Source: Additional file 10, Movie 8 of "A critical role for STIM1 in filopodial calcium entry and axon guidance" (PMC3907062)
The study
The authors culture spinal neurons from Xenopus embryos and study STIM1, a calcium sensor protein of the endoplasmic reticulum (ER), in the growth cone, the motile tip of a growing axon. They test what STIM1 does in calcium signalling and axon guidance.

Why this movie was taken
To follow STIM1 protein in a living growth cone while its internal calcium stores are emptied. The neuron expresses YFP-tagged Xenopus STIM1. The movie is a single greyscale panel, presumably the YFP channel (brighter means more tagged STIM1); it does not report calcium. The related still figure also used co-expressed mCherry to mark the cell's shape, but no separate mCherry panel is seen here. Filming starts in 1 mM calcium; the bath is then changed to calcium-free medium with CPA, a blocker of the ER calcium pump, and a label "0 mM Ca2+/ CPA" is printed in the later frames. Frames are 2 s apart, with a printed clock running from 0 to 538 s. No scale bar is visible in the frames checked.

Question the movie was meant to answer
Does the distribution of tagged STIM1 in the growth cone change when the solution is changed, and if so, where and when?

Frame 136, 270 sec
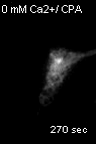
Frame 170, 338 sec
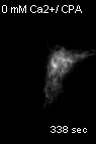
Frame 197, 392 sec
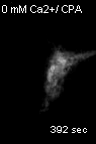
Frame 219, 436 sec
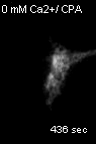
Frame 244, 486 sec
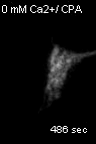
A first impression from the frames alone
The brightest STIM1 enrichment seems to march outward along the cone before it disappears. Seen: after the 270 s peak near the axon neck loosens, a compact STIM1 spot forms farther out (292-306 s) and stays nearly fixed through 352-384 s. The outer enrichment then lies progressively farther along the outer side (392 s streak, 398 and 414 s patches, 430-436 s patch), and a small margin spot is present at 444-460 s. The notes treat these as separate rearrangements, but in order they form a mostly one-way path toward the edge while the axon neck stays roughly in place. Inference: one STIM1-rich ER domain, or oligomers with their ER, may move outward in steps with pauses, by motors, microtubule growth or capture at the surface. Alternatively, unrelated tubule heaps happen to form in an outward order. Other bright patches near the neck coexist at 392-436 s, so identity across the gaps is unproven.

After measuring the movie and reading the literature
STIM1 brightness shifts outward in overlapping steps
In one growth cone with emptied calcium stores, patches of the ER protein STIM1 shifted outward for about two minutes after an earlier inward phase, but the later patches appeared while the earlier ones were still there, so a single marching patch is not shown.

This is one cell in one movie, without an ER marker, labelled microtubules or vehicle exchange, so cause and mechanism are untested.

The growth cone holds a mesh of STIM1-labelled ER in which bright patches come and go. The question is whether one of them marches outward between about 290 and 460 s, after calcium-free CPA.

Part of this is real. One patch is followed without a break; it moves about 10 pixels outward at 264-304 s and then sits still for about 90 s. A narrow streak then extends from it along the outer side (frames 190-199), and its far end becomes the brighter part. A position-normalised kymograph shows a diagonal band at about 376-460 s, small regions peak in outward order, and the outer part of the cone rises from 23% to 32% of the total with steady total signal. Drift, focus, bleaching and repeated frames do not explain this.

A single marching maximum does not hold. From frame 197 the brightest point is mostly back near the axon neck. In both later handovers (2 of 2) the new patch is present before the old one is lost, and the third appears about 10 pixels farther out while the second does not move toward it. The first handover may be stretching of the same membrane; the pixels cannot settle it.

On direction the evidence is mixed. Mean drift of 22 strong tracks is zero, and 13 of 29 handovers are outward. But all 5 large steps starting in frames 124-213 are outward, and 96% of 1,500 random curved paths score outward in frames 167-216. The reader was therefore right that this interval leans outward, and it involves more than the chosen path. It is not unique in strength: in frames 67-126, also after the solution change, nearly all the same paths score inward, and the extremes over the movie are alike (+0.545 and -0.531). The first patch also went inward before it went out.

The best account is ordinary ER rearrangement with an inward and then an outward phase, at about 0.7. A carried domain and depletion-driven capture remain at about 0.12 each. The resting period is too short to say whether such phases occur without depletion.

Neither the passages read nor Figure 5 follows patches inside the cone; the paper uses the movie for entry into filopodia. Moving ER in growth cones, moving STIM1 puncta in young neurons, and microtubule-dependent STIM1 redistribution are published. Pavez 2019 could not be read. Interest is low.

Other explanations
(1) One STIM1-rich domain carried outward in steps (motors, microtubule tips): 0.12. For: the first step is one unbroken track; at frames 190-199 a streak extends from A and its far end becomes brighter; the outward phase is cone-wide. Against: C appears about 10 px beyond B while B persists and does not move to it; patch matching shows no steady outward flow (largest outward bins +0.14 to +0.17 px/s at A, AB and B; A also -0.22; inner control +0.18).
(2) Depletion-driven capture of STIM1 at successive ER-plasma membrane sites: 0.12. For: all of it follows CPA, and the outward phase is late. Against: inward phase comes first after CPA; patches later disperse (share of brightest 5% of pixels 10.7% to 9.0%). No membrane marker or vehicle control.
(3) Drift, focus, thickness or display: 0.06. Against: stable neck-side outline, sharpness, total signal. Thickness changes cannot be excluded, as mCherry is not in the movie.

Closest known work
Nearest opened: PMC9161492 (passages): ER-lumen mCherry-KDEL moves in the core and filopodia of motoneuron growth cones, reduced by blocking F-actin. Same: ER remodelling inside growth cones. Differs: luminal marker, mouse, no depletion, no outward sequence in the passages read. Left as new: the order and timing of STIM1 patches in one Xenopus cone.
PMC7813759 (passages): STIM1 puncta move slowly along dendrites of young hippocampal neurons and some enter filopodia. Differs: dendrites, puncta.
PMC8602801 (passages): after thapsigargin STIM1 aggregates toward the cell periphery; trafficking needs microtubules and EB1. Differs: cancer cells, no growth cone.
PMC7090928 (passages): reconstituted microtubule-tip membrane pulling; says tip attachment is a small fraction of ER movements in cultured cells. Differs: in vitro.
Not readable: Pavez et al. 2019 (PMC6595949), the most relevant by title, so novelty is not settled.
PMC3907062: source paper, see above.

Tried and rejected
Global brightest pixel: inward over the whole interval. Mean drift of strong tracks: no bias. Chain permutation: p 0.07, undecided. Hand-drawn outer path: strong but selected. Straight lines: outward up to +0.36, inward to -0.44, then replaced by 1,500 random curved paths, which went partly against my first reading by showing a cone-wide outward phase. Patch matching: too noisy. My first report called two outward steps (starting frames 47 and 61) rest-period steps; they are after the solution change, and this is corrected. Calcium movie: no use as a STIM1 control.

